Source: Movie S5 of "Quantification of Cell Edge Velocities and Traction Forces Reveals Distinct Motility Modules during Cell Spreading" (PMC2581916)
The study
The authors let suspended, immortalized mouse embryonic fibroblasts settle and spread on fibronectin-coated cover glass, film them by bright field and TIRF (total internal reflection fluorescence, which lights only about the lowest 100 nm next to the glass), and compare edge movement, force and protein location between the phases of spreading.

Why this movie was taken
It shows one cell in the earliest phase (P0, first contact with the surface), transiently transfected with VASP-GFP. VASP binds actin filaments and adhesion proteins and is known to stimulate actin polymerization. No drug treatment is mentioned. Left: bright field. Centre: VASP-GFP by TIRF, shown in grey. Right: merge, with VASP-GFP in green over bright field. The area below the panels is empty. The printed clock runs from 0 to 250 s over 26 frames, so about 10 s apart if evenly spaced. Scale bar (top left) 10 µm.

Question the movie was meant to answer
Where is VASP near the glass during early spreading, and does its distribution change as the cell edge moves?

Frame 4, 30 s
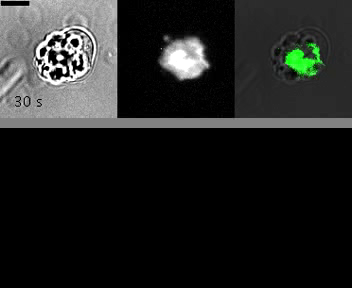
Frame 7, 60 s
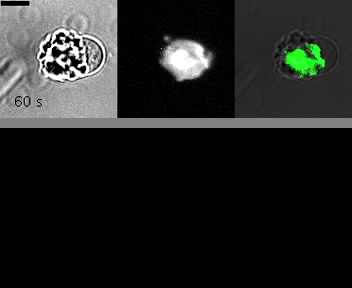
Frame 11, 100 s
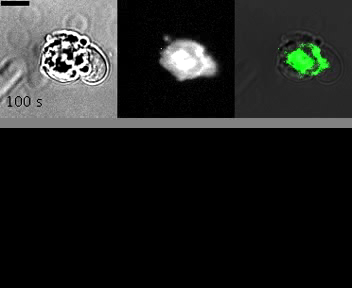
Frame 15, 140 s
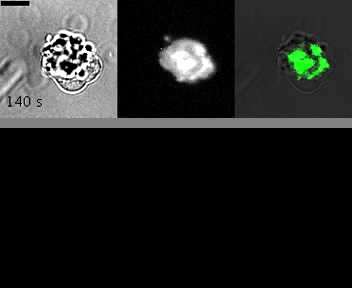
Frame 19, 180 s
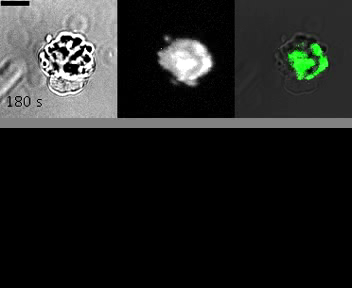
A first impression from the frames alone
The bleb advances in stick-slip steps: a sharp cleft holds it, then disappears within about one frame, roughly every 70-90 s. Frames show a cleft ahead of the bleb three times: at 10-20 s (gone by 30 s), 90-110 s (gone by 120 s) and 170-180 s (gone by 190 s). After the last one, membrane lifts off roughly 8-9 µm of neighbouring wall in 10 s or less, so the tangential front moves near 1 µm/s, well above the average rate of circulation. The notes treat these as separate steps and do not remark on the recurrence. Inference: membrane-cortex attachment at the cleft resists until pressure, perhaps raised by contraction of the trailing flank, exceeds a peeling threshold. Each cycle would then have a loading phase and a fast unzipping phase. Three events are too few to establish a period.

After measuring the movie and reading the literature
Travelling membrane bulge advances in runs and pauses
In one newly settled mouse cell, a large blister-like bulge travels part-way round the cell in runs separated by two pauses of roughly 40-50 s, but one cell filmed every 10 s cannot show whether a pinned membrane snaps open, small bulges merge, or the front meets local obstacles.

The tests that would decide the mechanism cannot be run on this movie: faster frames, membrane and actin labels, many cells, altered pressure. What follows is one cell and one incomplete lap.

A suspended fibroblast that has just touched fibronectin carries a large clear bleb, which travels clockwise from upper right, along the bottom, to the left side in about 200 s. The first reader proposed stick-slip: a cleft holds it, then gives way within one frame.

The stop-go motion is seen. All three clefts are present. An edge kymograph shows runs of about 1.5°/s (20-50 s) and 1.7°/s (100-130 s), with slow advance, about 0.3°/s, between them and none measurable at 140-170 s. The mean is about 0.9°/s, or 0.12 µm/s. Frames do not repeat and drift is at most half a micron. At low thresholds the order of onset in event 1 breaks down, and the automatic edge fails on the left, so the third event is read by eye.

The cleft does not track the holding: the front is nearly still at 50-70 s with a smooth flank. Nor are the releases alike. In event 1 a bulge ahead was present from the start and rising. In event 2 the wall ahead was flat and lift moved along it over 20-30 s, the best case for peeling but not a one-frame release. In event 3 about 10 µm of wall lifts between 180 and 190 s. A thin crescent was visible there beforehand, and 5 of 7 lines had moved outward 0.4-0.9 µm; but 2 of 7 moved inward, and the opposite wall moved left by a similar amount, so body shift is possible. One clear bulge ahead, one weak and one absent do not support a general rule. The 1 µm/s speed rests on one interval, and two intervals cannot define a period.

I favour irregular recruitment of neighbouring wall, sometimes by merging with a bulge ahead (about 0.4). Threshold peeling (about 0.3) and local obstacles (about 0.2) remain open. Cause is untested in every case.

S3 shows small separate blebs and S1 chiefly spreading; neither tests this. The paper gives 0.63 µm/s lateral propagation in another cell and shows this cell in Fig 7A at 30 s spacing for VASP only. Delamination beside a tear is standard bleb mechanics. What remains new is a paused advance in one circling bleb.

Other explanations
1. Stick-slip peeling at a pinned cleft, about 0.3. For: pauses then runs; cleft deepening at 90-110 and 160-180 s; event 2 has no bulge ahead; if the event-3 crescent is only body shift, event 3 fits too. Against: the front is also nearly still without a cleft (50-70 s); event 1 has a bulge ahead; event 2 takes 2-3 frames. Pressure, linkers, actin and trailing-flank contraction untested.
2. Local obstacles (stronger cortex, folds, glass adhesions), about 0.2. For: only two stopping places; VASP-lit contact grows beneath the bleb. Against: nothing measured at the clefts, and no second lap to show the same places.
3. Sampling, projection or focus as a full account, about 0.1. For: 10 s frames, edge seen in projection, event 3 from one interval and by eye. Against: each pause spans several frames, above 5° sampling.
A regular 70-90 s cycle: releases near 25, 115 and 185 s give 2 intervals (about 90 and 70 s); no period can be claimed.

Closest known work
Nearest opened: PMC2581916 (source): same cell; lateral propagation of P0 blebbing as a mean in another cell. Left as new: the uneven, paused advance of one circling bleb, n = 1. PMC3989058 (review, opened by keyword): local loss of attachment or cortex tear, delamination beside the tear, actomyosin pressure; same general mechanism, no circling stop-go front in the passages read. PMC9337749 (review, opened by keyword): no circus-movement passage returned. Not opened, search openings only: PMC5709380, bleb growth with bilayer-cortex rupture and a critical weakened size; PMC5532237, Dictyostelium blebs prefer concave regions where membrane tension helps detachment, which would make a concave cleft favour detachment. Circling blebs ('circus movements') are recalled knowledge; six searches retrieved no open paper on them, so this was not checked in print.

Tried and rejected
Threshold segmentation, two polar dynamic-programming outlines and seeded minimum-cost outlines strayed into granules or debris and gave no numbers used here. Line profiles and an outermost-edge polar kymograph recover the obvious passing bleb on the right and bottom but fail on parts of the left. Rejected: a regular period (2 intervals); 1 µm/s as an established unzipping speed; my earlier statement that a bulge lay ahead in two of three events, now one clear and one weak. VASP at the clefts and trailing-flank contraction were not measured.

